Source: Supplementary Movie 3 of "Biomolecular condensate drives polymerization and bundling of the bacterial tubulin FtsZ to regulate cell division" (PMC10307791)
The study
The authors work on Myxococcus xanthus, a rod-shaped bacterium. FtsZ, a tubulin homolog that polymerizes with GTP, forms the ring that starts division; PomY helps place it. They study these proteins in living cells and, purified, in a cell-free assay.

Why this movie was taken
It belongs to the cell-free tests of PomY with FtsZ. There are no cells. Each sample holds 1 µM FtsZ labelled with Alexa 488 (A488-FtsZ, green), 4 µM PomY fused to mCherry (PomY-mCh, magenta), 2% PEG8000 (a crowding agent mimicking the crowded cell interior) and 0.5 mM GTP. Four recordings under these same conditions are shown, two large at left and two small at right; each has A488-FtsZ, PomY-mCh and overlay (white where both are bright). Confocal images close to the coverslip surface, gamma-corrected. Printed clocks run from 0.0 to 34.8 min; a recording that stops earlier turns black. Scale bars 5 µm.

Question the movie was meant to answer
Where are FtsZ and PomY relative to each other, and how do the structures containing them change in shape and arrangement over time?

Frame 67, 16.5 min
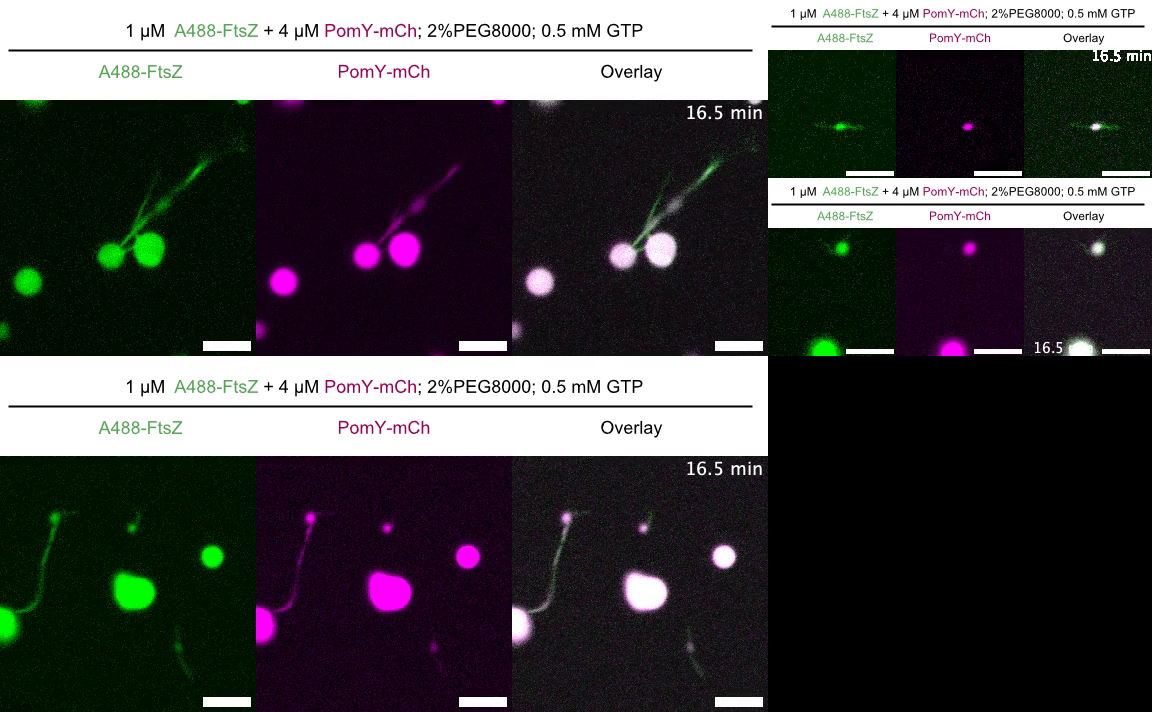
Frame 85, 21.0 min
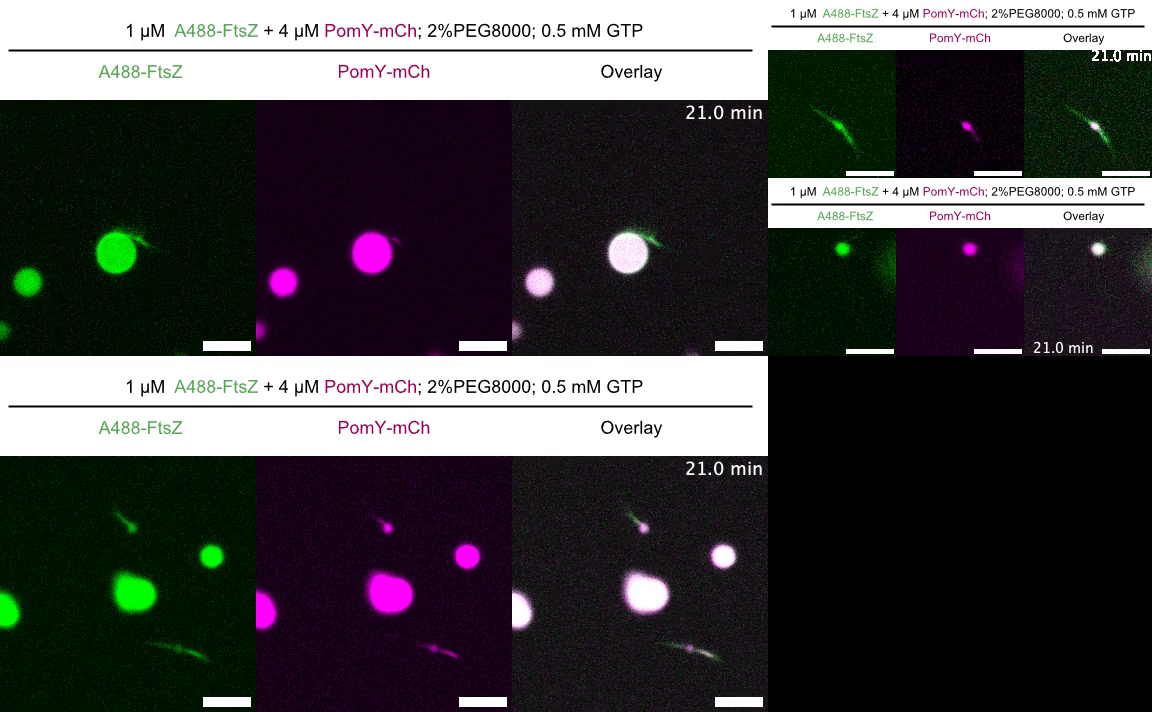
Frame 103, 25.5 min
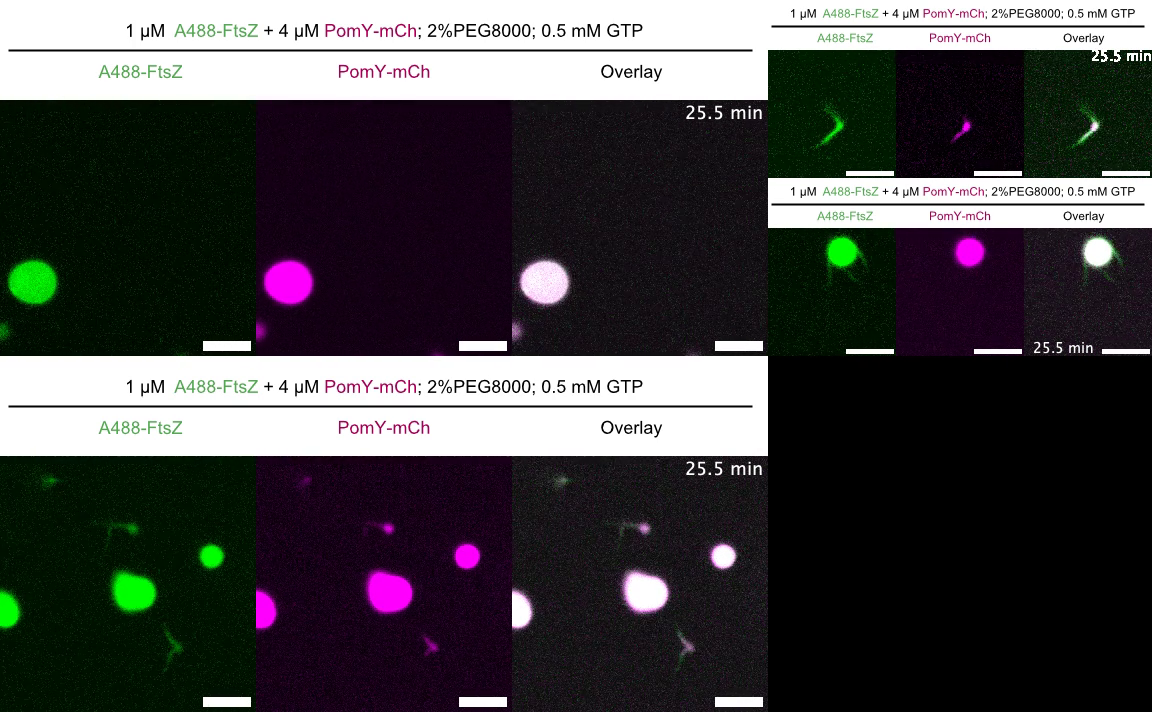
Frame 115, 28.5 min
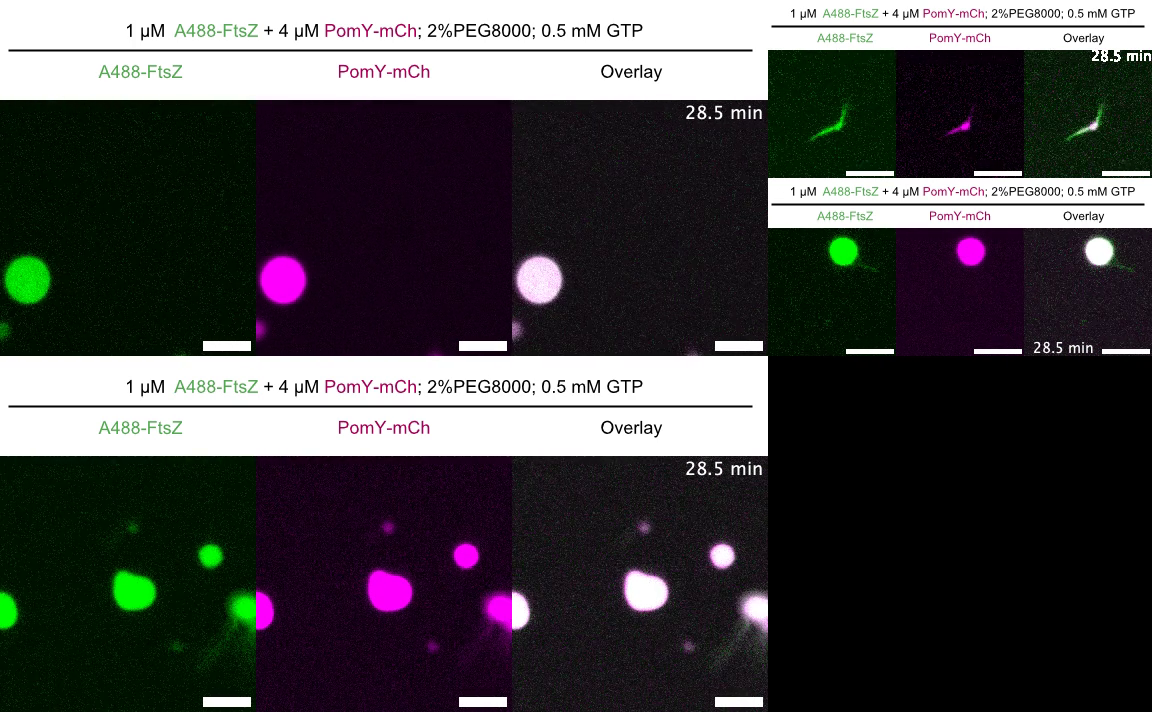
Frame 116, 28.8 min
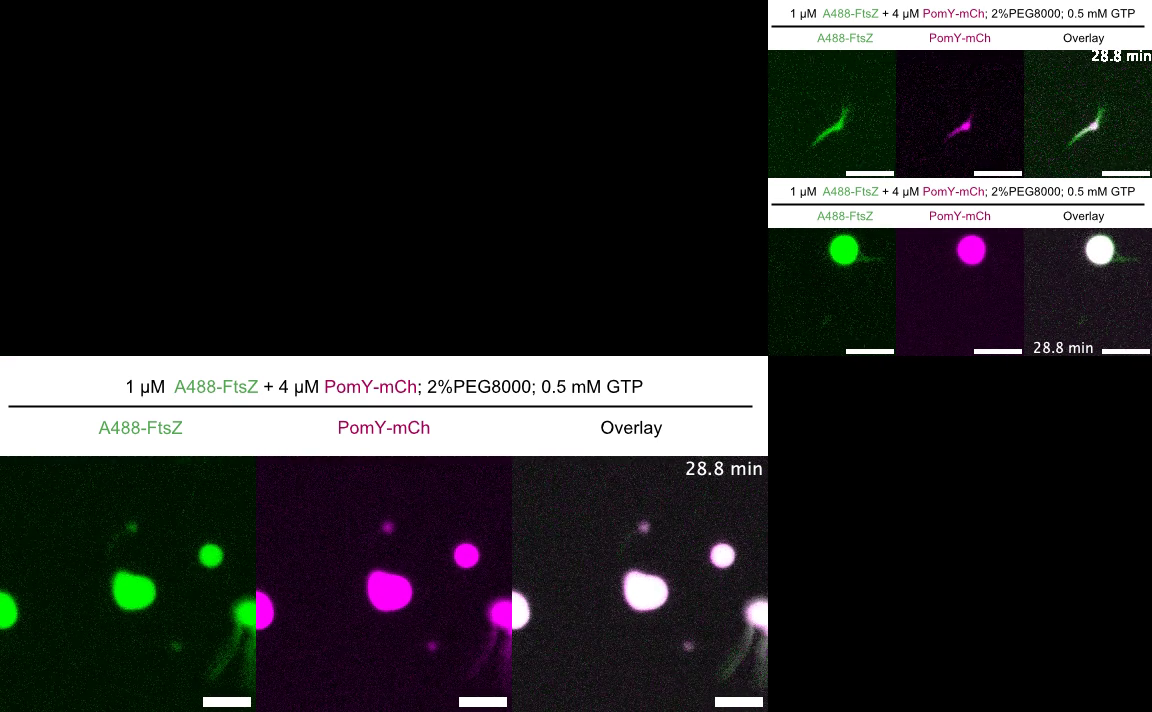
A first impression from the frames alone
PomY forms a cone, like a meniscus, where the bundle enters the larger condensate. Seen: at 22.8 min the larger condensate is drawn into a cone along the bundle, in both proteins and clearly in PomY. The junction with the smaller condensate is much more abrupt. Established: a liquid that wets a fibre can climb it and pull on it. Inference: the cone is the visible trace of capillary pulling, and its asymmetry may explain why the larger body moves most, the smaller one perhaps being better stuck to the glass. The alternative is a bundle that splays into separate filaments inside the larger body and deforms it mechanically.

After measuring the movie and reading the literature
Brief flared foot on one condensate's filament bundle
In one of two bridged droplet pairs, a flared cone rich in both proteins sat where the filament bundle met the larger droplet, but it appeared before the droplet moved and shrank as it moved, and the second pair came together without a comparable cone, so the cone is not a good marker of liquid pulling.

The first reader saw the larger of two condensates drawn into a cone along a bridging FtsZ bundle, with a sharper junction at the smaller one, and read this as a meniscus that reveals capillary pulling. The cone occurs in one of the two bridged approaches I could follow, and at neither smaller end. Filaments within it cannot be resolved, and three-dimensional shape and exchange cannot be tested here.

The cone is real. At 22.2-22.8 min the bundle widens from 5-10 px to as much as 16-20 px at the large condensate, in both proteins, while at the small one it stays 5-8 px. It is not blur from the bright body. At 22.8 min the bright PomY outline bulges by 0.77 µm. PomY rises relative to FtsZ toward the large body and thins toward the small one. FtsZ in the cone nearly reaches the level in the condensate, so it is not a foot of PomY alone; PomY inside bodies is clipped.

The reading fares less well. The cone is widest when it appears, while the bright outline is round and the main travel has not begun; it then shrinks at a steady 1.2-1.6 µm per 15 s. In the second pair the larger body also travels, up to 2.7 µm in 15 s, but its bundle stays 4-6 px wide from 0.6 µm outside it; a smaller foot cannot be ruled out on that irregular body. In Supplementary Movie 2 PomY forms a similar cone on PomX while the body hardly shifts. Just before contact both bodies wobbled about equally, over four steps. Two events weaken the link; they do not disprove capillarity.

My preferred account, at about 45%, starts with filaments. The large condensate carried a branched bundle earlier, which left the focal plane, and open PomY-coated fans exist elsewhere. I infer that a bundle end returned into focus, compacted and was absorbed with PomY in its gaps. Two measurements go against a simple fan: integrated FtsZ more than doubled instead of being conserved, and a second fan met a large body without leaving a comparable cone. A merging bead would explain the extra FtsZ but was not seen arriving.

The paper reports coated bundles, lens-shaped deformation and wetting of PomX, and its TEM shows dense bodies tapering onto bundles. Fig. 8f and Supplementary Fig. 14b use this field but end at 18.2 min. Tapered coated bundles and capillary bundling are known for microtubules. This is a modest instance of familiar behaviour.

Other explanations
1. A liquid meniscus whose size records capillary pulling, its asymmetry explaining why the larger body moves (first reader). About 20%. For: PomY enrichment, bulge of the bright outline, no small-end cone, liquid fusion afterwards (frames 96-103), PomY cones on PomX in Movie 2. Against: the cone is widest at frame 90, before the main travel, and shrinks while speed stays 1.2-1.6 µm per 15 s. In the other pair the larger body moves 1.33, 1.47, 2.68 µm per 15 s (frames 129-131) with a bundle 4-6 px wide from 6 px off its surface; a flare within about 0.4 µm of that irregular body cannot be excluded. In Movie 2 a PomY cone forms while the large body shifts only about 3 px. Both upper bodies wobbled about equally once the tail was out of view (frames 86-89, about 0.12 vs 0.13 µm per step, 4 steps only), so 'small one better stuck' has no support here. Over frames 75-89 the large body did move slightly more per step (about 0.16 vs 0.11 µm), but with its tail attached for much of that time, so a small difference in sticking is not ruled out.
2. A small PomY/FtsZ bead on the bundle merging into the large body. About 20%. For: a bead of radius about 8 px on the attached network in frames 79-82; an earlier bead reaching the body in frames 69-71 and leaving a short foot gone by frame 73; it explains the doubled FtsZ. Against: no bead is seen arriving in frames 84-89.
3. Tilt and focus. About 10% as the whole cause, probably part of frame 90, where the whole bundle is blurred. Against: integrated signal rises in the cone, and the flare persists in frames 91-92 when the bundle is sharp.
4. Halo, saturation or another display effect: about 5%; the halo 8 px out on the other side is 2-4 grey levels against about 100-200 in the cone.

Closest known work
Nearest: PMC10307791 (source; opened): same proteins, coated bundles, lens-shaped deformation, and PomY wetting and deforming on PomX. Left as new: only a description of one two-ended junction during approach, and that the cone and the travel do not go together.
PMC13308056 (opened): bioRxiv 2026, condensed TPX2 and BuGZ bundle microtubules by capillary bridges, with force measurements. Same physical idea; different proteins and scale, and no cone at a micrometre droplet in the passages read.
PMC10876603 (opened): CPC condensates give tapered, CPC-coated microtubule bundles emerging from droplets. Same taper and coat; no bridged approach in the passages read.
PMC10367440 (opened): MAP65 condensates grow microtubule asters and tactoids; no cone or towing in the passages read.
PMC6959270 (title and opening only): TPX2-tubulin co-condensation on microtubules.

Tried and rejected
Cone as halo or saturation: rejected by comparison with the opposite side. Display gamma as the source of the PomY/FtsZ gradient: direction survives an exponent-2 correction, true gamma unknown. Cone size tracking speed: fails within the event and between the two events. Smaller body less mobile beforehand: no clear difference in frames 86-89. Pure splay conserving FtsZ: not met. First circle fit included white page area and was discarded; redone in a check. Corner condensate as drift marker: clipped by the frame edge, unusable. Upper approach at frames 66-68: no bundle measurably entering the larger body, not counted.

